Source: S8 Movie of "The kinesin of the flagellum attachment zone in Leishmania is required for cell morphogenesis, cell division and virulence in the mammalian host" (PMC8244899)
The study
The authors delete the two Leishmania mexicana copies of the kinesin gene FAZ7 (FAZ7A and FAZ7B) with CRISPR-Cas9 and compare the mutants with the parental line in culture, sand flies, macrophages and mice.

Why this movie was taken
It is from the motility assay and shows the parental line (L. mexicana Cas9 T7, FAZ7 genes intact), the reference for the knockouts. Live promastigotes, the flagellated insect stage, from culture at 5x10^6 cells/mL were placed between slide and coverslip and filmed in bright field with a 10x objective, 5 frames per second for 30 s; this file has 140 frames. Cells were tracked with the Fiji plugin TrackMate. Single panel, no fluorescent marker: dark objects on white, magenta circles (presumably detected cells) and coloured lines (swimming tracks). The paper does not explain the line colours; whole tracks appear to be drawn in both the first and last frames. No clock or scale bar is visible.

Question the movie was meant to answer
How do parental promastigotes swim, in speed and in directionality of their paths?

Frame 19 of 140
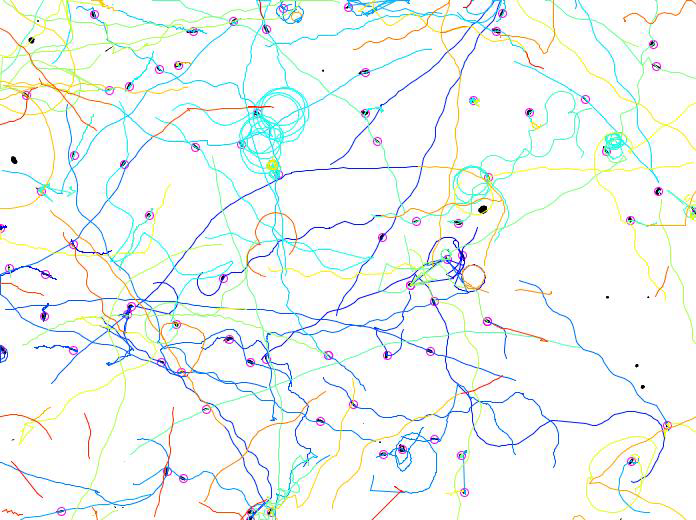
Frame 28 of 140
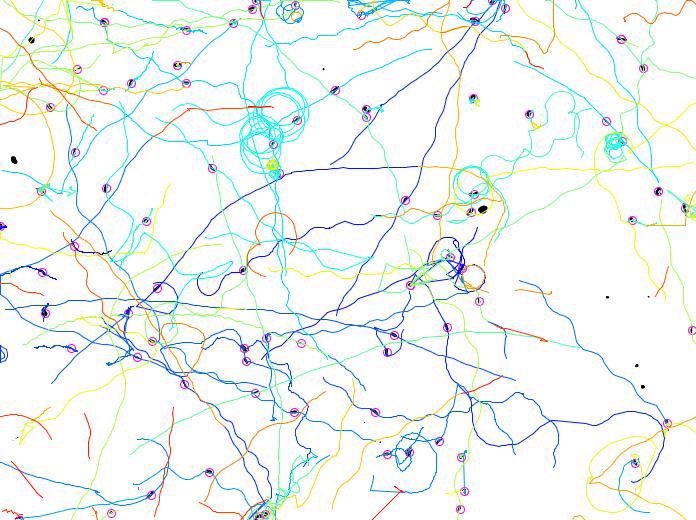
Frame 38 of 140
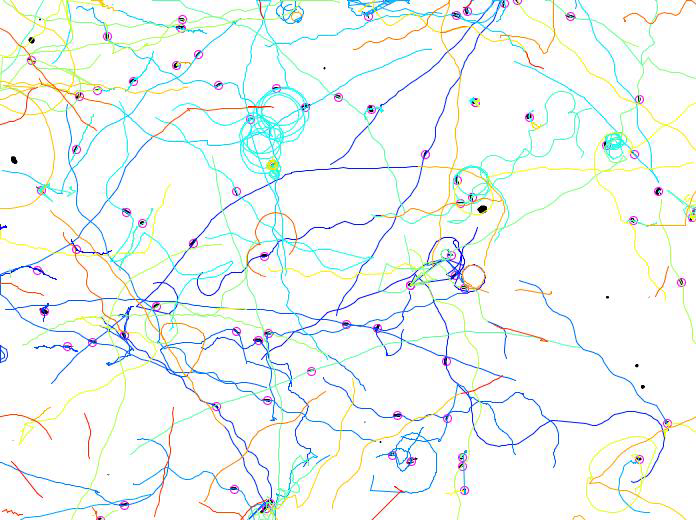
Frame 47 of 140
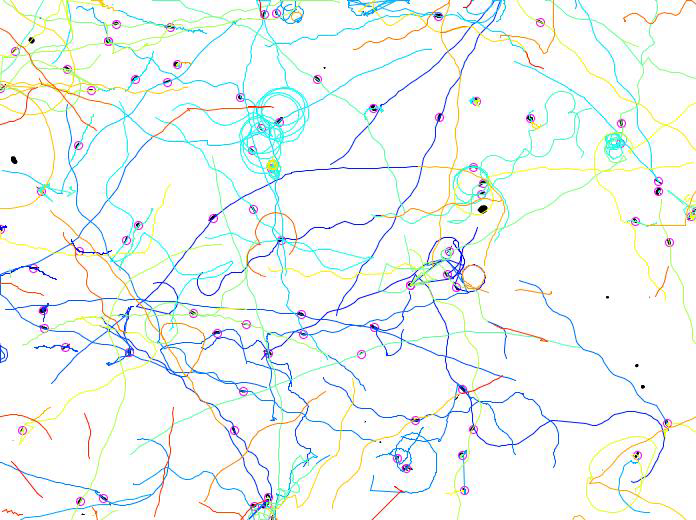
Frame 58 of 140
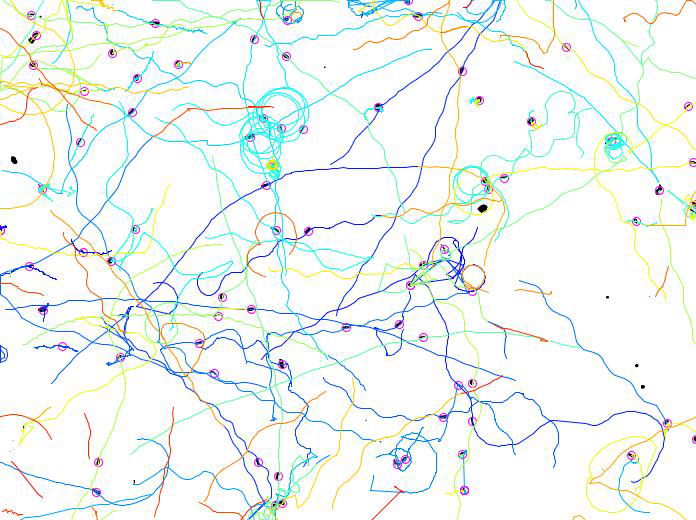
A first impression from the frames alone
A stop-and-go cell leaves each of three pauses as another swimmer passes close by. Seen in frames: this cell swims down, stays almost still from about frame 12 to 28, leaves in a sharply different direction, is nearly still again at about 38-48, moves off, and lingers a third time at about 60-68. A different runner comes near at each restart: one crosses leftward at 28-32, one passes rightward at 48-52, each at roughly two body lengths, and one overlaps it at 68-71. The notes do not follow this cell through the three cycles. Inference: a neighbour's flow field or touch may release a stalled or glass-held cell, or trigger a change of beat. Coincidence in a busy field is the main alternative, and identities could swap at the third encounter.

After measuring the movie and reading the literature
Paused parasite restarts near passers-by, probably by chance
One swimming Leishmania cell stopped three times and each time set off again as another cell came within about two body lengths, but among 11 other pausing cells in the movie only 3 of 12 restarts had a passer-by that close, exactly what chance predicts.

The first reader described the cell correctly. It swims down, stops, turns back up-left, stops again, moves right and up, stops a third time and leaves. Speed falls to about zero at frames 13-25, nearly so at 39-49, and to zero at 63-65, with runs of 3-4 px/frame between. On 3 of 3 departures a different runner is near: about 20, 18-19 and 16 px away when the cell starts to move, with closest approach a few frames later. Consecutive frames show that the cell and the third runner do not trade places.

Whether neighbours cause restarts is a different matter, and the decisive experiments, dilution and fast imaging of the flagellum, cannot be done here. The cell rests where traffic is heavy: a mover comes that close 13%, 26% and 15% of the time at its three sites. Three in a row has a naive chance of 0.5%, before allowing for its having been chosen because it looked striking.

The fair test is the other pausing cells. Early versions went against my reading: close passes were over-represented at restarts, the frame-by-frame hazard was doubled without the focal cell (p=0.017), and 7 of 18 other restarts had a mover within 15 px against 3.4 expected (p=0.03). Viewing the near events showed broken tracks, exchanged identities and clumps, beside a few clean encounters. I therefore repeated the test with fixed rules that remove these from both data and shuffles. Without the focal cell, 3 of 12 restarts in 11 cells had a runner within 22 px, against 3.2 expected; the hazard was not raised; the knockout movie gave 2 of 11 against 2.4. A coupling behind half of restarts would have shown up about three times in four. The rules were written afterwards and drop two good-looking encounters, so a weak effect remains possible.

The behaviour has an ordinary explanation. Leishmania interrupt forward swimming with a reversed, asymmetric beat that turns the cell, and metacyclic L. mexicana run, slow, turn and run again when 100 times more dilute, so neighbours are not required. The beat cannot be seen here, so this is inference. Trypanosomes reverse their beat when trapped among obstacles, so the idea is not absurd.

The source paper gives only average speed and directionality. Verdict: a real, well-described coincidence; the proposed cause is not supported.

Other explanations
A. A close pass or touch releases a paused cell (reader's idea), about 9%. For: the focal cell 3 of 3; track 139 leaves as a runner passes at about 8 px; track 45 leaves with a runner at about 15 px; the uncleaned excesses in checks. Against: 3 of 12 cleaned restarts against 3.2 expected, hazard not raised; restart precedes closest approach; no cleaned excess in S9 (2 of 11 against 2.4). An immobile-looking cell had 6 passes within 22 px, but it is dubious as a control. A weak effect, below about 50% of restarts, is not excluded.

B. Passive push by the runner's flow, about 2%. Against: the cell keeps swimming at 3-4 px/frame for about 10 frames after the first two passes and its heading differs from the runner's on two of three occasions.

C. Global jolt restarting several cells, about 1%. Five of 21 restarts fall at frames 26-27, not unusual clustering (p=0.25), and the one immobile cell usable as a marker does not move.

D. Identity swap producing the focal case: rejected by eye for this cell. Linking errors do create many of the other apparent cases.

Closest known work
Nearest: PMC8238501 (opened, passages read): metacyclic L. mexicana run and tumble, slowing at sharp turns, at 5x10^4 cells/mL. Same: stop, reorient, go. Differs: dilute, no neighbour analysis in the passages read; procyclics meander without tumbles. What is left as new: only the untested neighbour trigger, which the counts do not support.

PMC6615630 (opened, passages): same parental line, Cas9 T7; tip-to-base swimming interrupted by base-to-tip episodes, occasional direction changes.

PMC7595685 (opened, passages): symmetric to asymmetric beat switching; the asymmetric beat rotates the cell.

PMC3499580 (opened, passages): T. brucei reverse the beat when trapped among obstacles and tumble randomly without them. Same idea of a mechanical cue; different species, fixed obstacles rather than passing cells.

PMC6333917 (opened, passages): Leishmania as hydrodynamic puller near walls.

PMC5308837 (opened, passages): L. mexicana paths curved, low directionality.

PMC7616082 (abstract opening only): alga with run-stop-shock motility and flagellar mechanosensitivity.

Nine searches found no report of passing neighbours restarting paused Leishmania.

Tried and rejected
First pause-exit test: 10 of 19 within 20 px against 4.4, p=0.008; included the focal cell and track fragments.

Speed-based exits, fragments near the event removed: against time shuffles p=0.04-1.0; against other times in the same pause p=0.01-0.05 for the 3-frame window at most settings; focal cell included; S9 null.

Focal cell excluded, with power: no significant excess in the parental movie (p=0.14-0.57); S9 p=0.04-0.82. A crude frame count there favoured proximity (0.19 against 0.07).

Frame-wise hazard with circular shifts: positive in the parental movie, weaker in S9. Events then listed and viewed: track 72 only drifts a few pixels as a runner passes; 154, 12, 119 and 37 are clumped or swap-prone. This viewing was not blind and covered near events only.

Event test with stop controls: parental restarts nominally positive, parental stops not; S9 both positive.

Cleaned, rule-based repeat applied equally to data and shuffles: no excess at restarts or stops in either movie. It was designed after the earlier results.

Global jolt: not supported.

